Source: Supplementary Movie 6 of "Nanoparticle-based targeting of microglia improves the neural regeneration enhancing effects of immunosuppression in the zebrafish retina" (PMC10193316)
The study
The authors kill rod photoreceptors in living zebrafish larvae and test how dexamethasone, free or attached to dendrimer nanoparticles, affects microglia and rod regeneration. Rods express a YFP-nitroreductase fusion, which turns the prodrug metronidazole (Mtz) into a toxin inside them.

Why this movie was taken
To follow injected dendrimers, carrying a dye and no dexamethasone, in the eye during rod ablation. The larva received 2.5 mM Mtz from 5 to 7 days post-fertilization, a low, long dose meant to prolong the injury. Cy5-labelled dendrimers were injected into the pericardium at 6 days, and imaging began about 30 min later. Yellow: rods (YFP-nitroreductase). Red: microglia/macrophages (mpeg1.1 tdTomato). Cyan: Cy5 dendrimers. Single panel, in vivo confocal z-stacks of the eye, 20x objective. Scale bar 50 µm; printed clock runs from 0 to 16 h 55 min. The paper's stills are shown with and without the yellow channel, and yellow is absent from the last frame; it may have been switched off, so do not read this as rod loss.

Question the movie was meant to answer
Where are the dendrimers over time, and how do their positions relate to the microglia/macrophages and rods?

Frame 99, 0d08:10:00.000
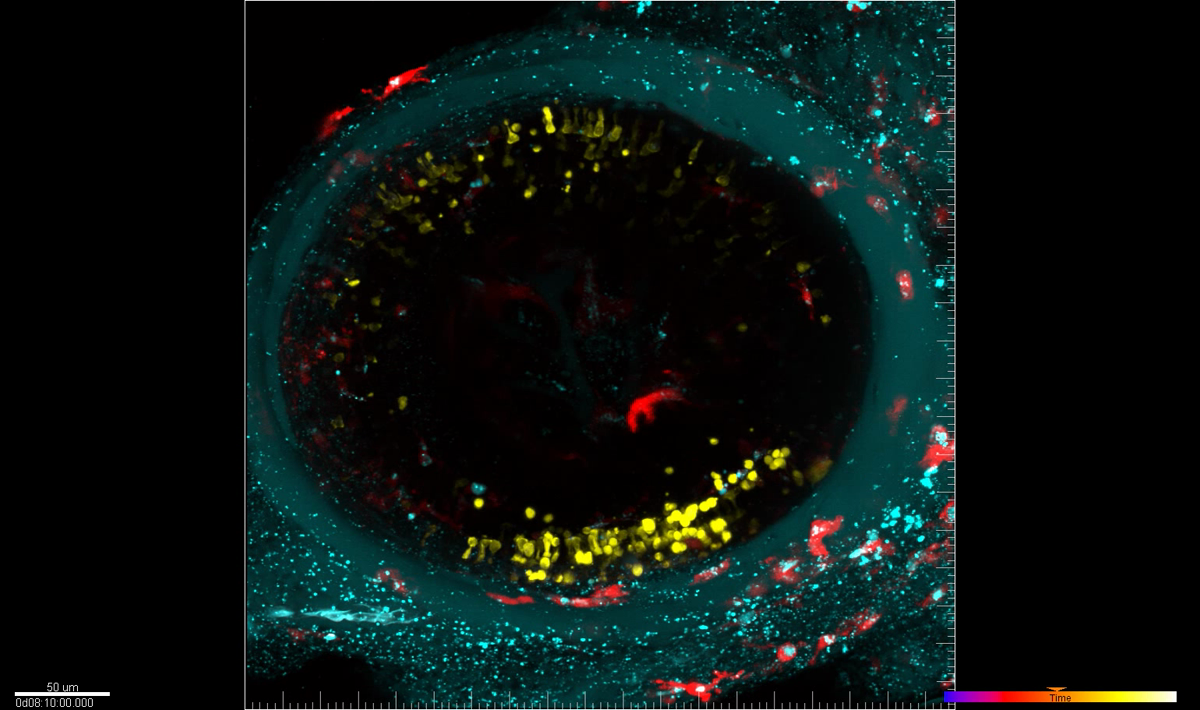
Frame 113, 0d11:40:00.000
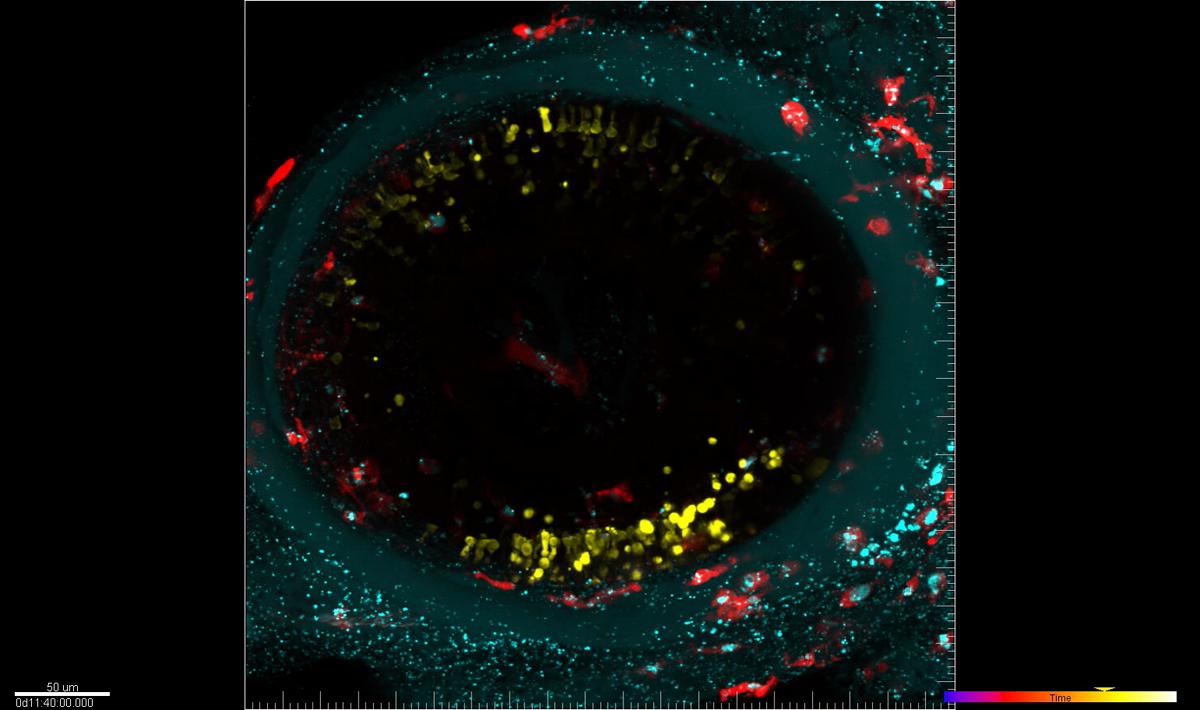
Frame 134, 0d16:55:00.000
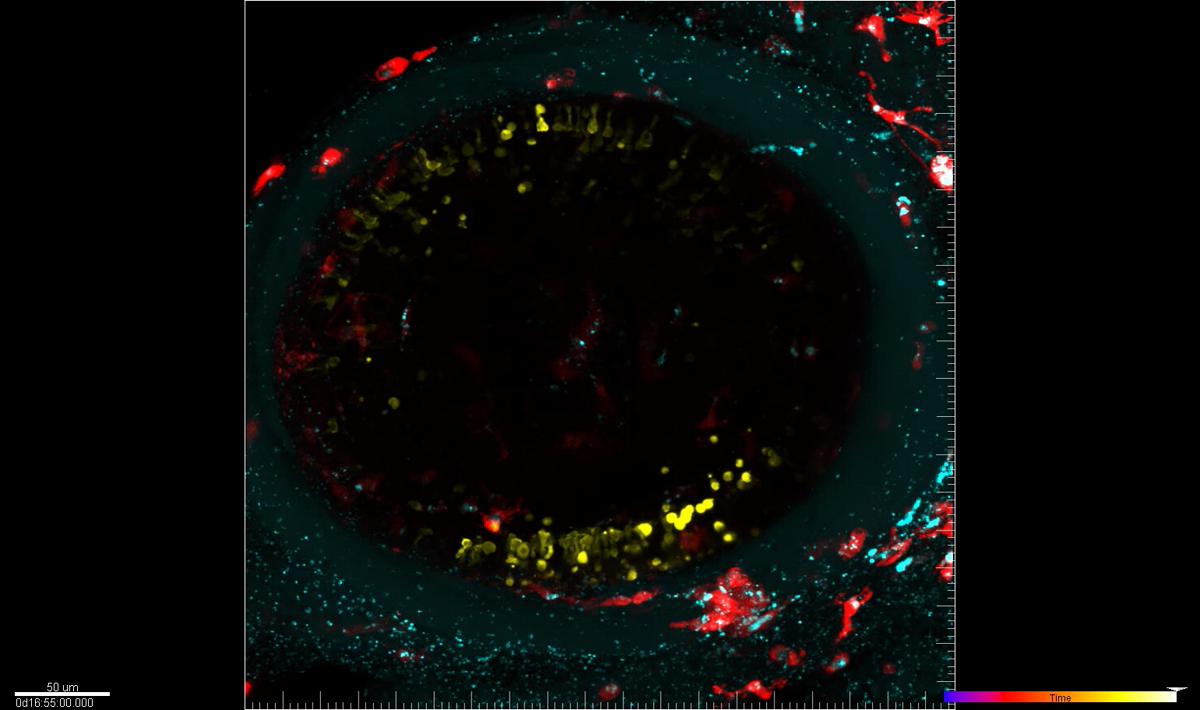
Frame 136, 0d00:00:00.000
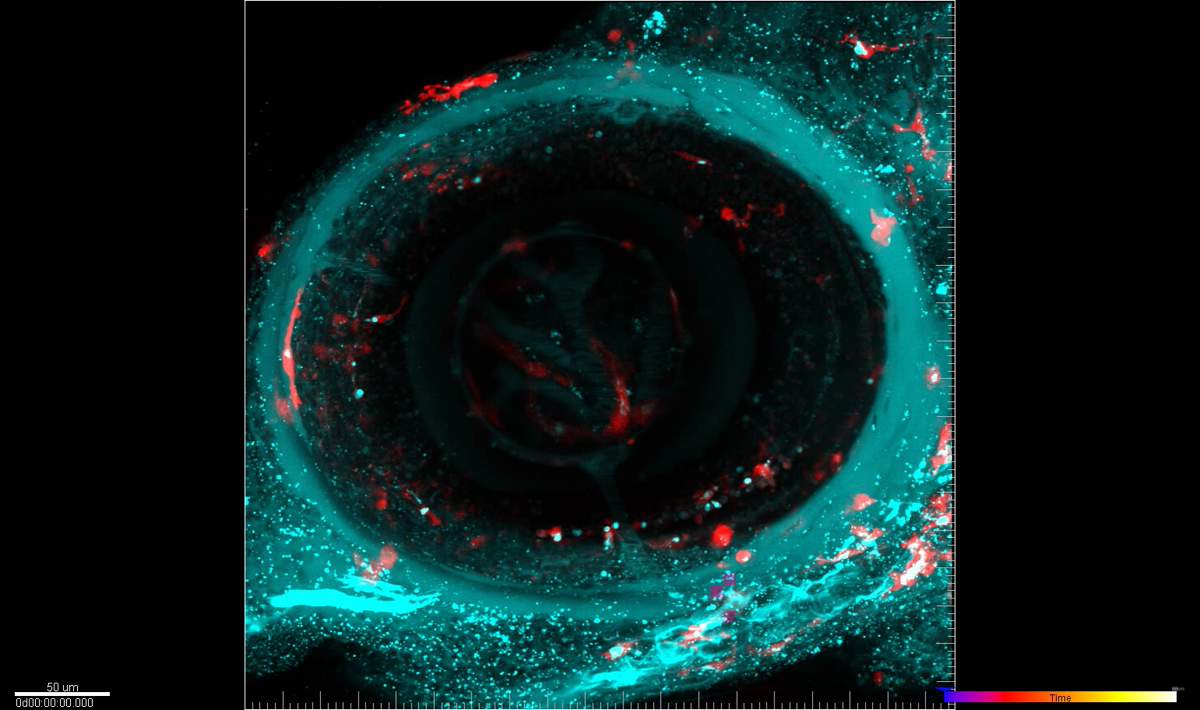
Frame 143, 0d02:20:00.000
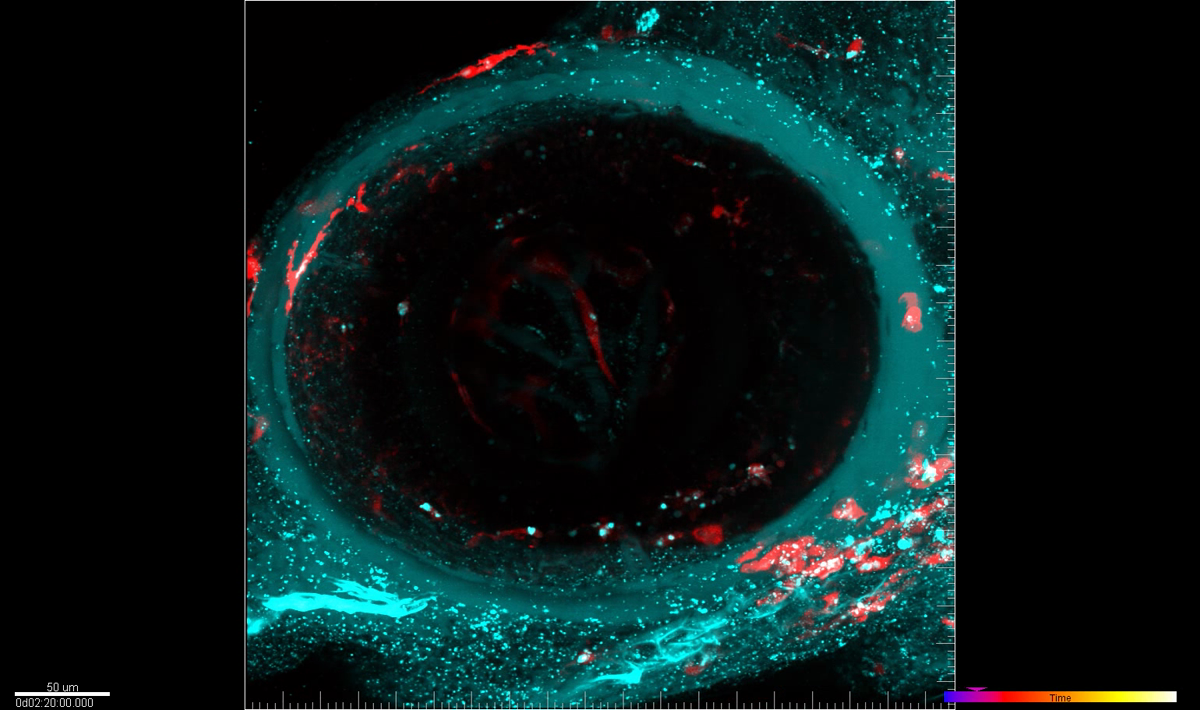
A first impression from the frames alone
Cy5-packed macrophages condense into a stationary rosette for about five hours. Seen: from about 12 h a group gathers at one site, packs into a rosette speckled with Cy5 by about 15 h, then extends protrusions, while other macrophages keep moving. The earlier crowd near 3 h dispersed within one to two hours, so this is a different, stable state. Inference: it could be a granuloma-like aggregate, fusion into a multinucleate cell, swarming around a dead cell or an indigestible Cy5 deposit, or one overloaded cell losing motility. The background does not predict dendrimer-laden macrophages forming a fixed aggregate.

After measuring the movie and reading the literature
Macrophage clusters gather and hold beside injured eye
Just outside one injured zebrafish eye, roaming immune cells carrying an injected nanoparticle gathered into a clump that stayed put and grew until filming stopped, after an earlier and larger but looser clump nearby had formed and broken up.

What cannot be tested comes first: there are no depth sections, no nuclear, membrane or cell-death markers, and no matched larva without dendrimer or without ablation. The claim rests on two clusters in one larva; one was seen to dissolve and the other is cut off by the end of the movie.

Outside the lower-right edge of the eye, red macrophages do assemble into a fixed cluster. With duplicates removed, each replay has 30 time points. From printed 12:15 to 16:55 the cluster's projected area rises from 285 to 966 square micrometres, with a fall at 13:25 after a neighbour had briefly touched it; other red objects nearby have a median near 60-70. The spot stays at least 80% filled for the last ten points. Its outline overlaps itself by 0.66-0.83 between points, against 0.15-0.34 for other periocular macrophages. Drift is about one pixel per step at most.

Three parts of the first reading need correction. The early crowd did not vanish in one to two hours: it reached 1,358 square micrometres and filled its spot at 69% or more from 2:20 to 7:00. It was, however, looser and less stable, with a longest 80% run of seven points and overlap of 0.39-0.71. The rosette's Cy5 load, 8-10% bright pixels, exceeds its surroundings and often the neighbours' median, but lies within their range of 0-38%. And 'about five hours' depends on a doubtful clock: Figure 3c labels the 12:15 image '4h', while Methods state 10- or 20-minute intervals, not 35. At 10 minutes per step it would be about an hour and a half. The figure's scale label also conflicts with the movie, so the true clock is open.

I favour ordinary gathering of separate macrophages at a local cue, at about 0.55. Cells appear to arrive and the mass stays lobed. The cue itself is not seen: no rod signal inside, and Cy5 at the site fell beforehand. Fusion, an early granuloma, or a fixed structure remain possible. Movie 5, with neither dendrimer nor ablation, shows no comparable rosette, only two macrophages in contact for over an hour. Movie 3 cannot test it.

Figure 3c shows the young cluster without comment, and the passages I read do not mention it. The nearest known result is infection-induced macrophage aggregates in zebrafish larvae; gathering around implants and wounds is also known. Only the setting is new, in one animal, so interest is modest.

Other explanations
Cells gathered at a fixed structure (neuromast, vessel, skin lesion), about 0.15. For: fixed position. Against: site occupancy was 0.40 at time 0, then 0-0.19 until 10:30; nothing distinct in transmitted light, which is weak evidence. Untested.
Early granuloma-like foreign-body aggregate to Cy5, about 0.12. For: cells carry Cy5, late mass still growing, median Cy5 load of neighbours often lower. Against: the load lies within the range of neighbouring cells; the earlier crowd dissolved. Untested without a dendrimer-free ablated larva.
Fusion into a giant cell, about 0.08. For: compact mass. Against: lobes and bright/dim sub-cells remain at the last point. Untested without nuclei.
Chance overlap in z-projection or other artefact, about 0.07. Against: overlap 0.66-0.83 versus 0.15-0.34 elsewhere, drift <=1.1 px, duplicates removed. Depth untested.
Single overloaded immobile cell, about 0.03. Against: 966 um2 versus a 57-71 um2 median for other objects, apparent joining.

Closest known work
Nearest: PMC5489177 (passages read): macrophage aggregates in zebrafish larvae with Streptococcus iniae, dependent on LTB4, in a subset of larvae at 24 h. Same: compact mpeg1 aggregates away from the injection site. Differs: infection; PBS and killed bacteria alone did not induce them.
PMC6899018 (passages read): macrophages gather densely and fuse near implants, fusion filmed in larvae. Differs: solid implant, nuclear markers.
PMC4819607 (passages read): indigestible beads impair zebrafish macrophage migration. Differs: beads; no aggregate in the passages read.
PMC9503817 (passages read): macrophages pack into a honeycomb over a brain stab wound. Differs: large open wound.
Not opened: PMC7372224 (neutrophil swarms), PMC8648768.
Left as new: only the setting, one larva with dendrimer-carrying periocular macrophages and no known infection or implant. The searches returned no such report, which is weak evidence of absence.

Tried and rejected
Replayed or frozen frames as the cause of stillness: rejected after reduction to 30 unique points. Drift: rejected. Rod debris in the cluster: no yellow signal inside. Pre-existing Cy5 deposit as seed: not supported, Cy5 at the site declined beforehand. Unusual Cy5 overload: within the neighbours' range, although above their median in most late frames. A sharp contrast with the early crowd: rejected for duration, kept in part for compactness and stability. The >=6-step occupancy list also returned edge-line pixels at x=245 and a red object inside the eye at (698,537), which I ignored. Not done: tracking of single cells, which could not be followed reliably between points, so speed could not settle the true interval; cell count in the rosette; depth.

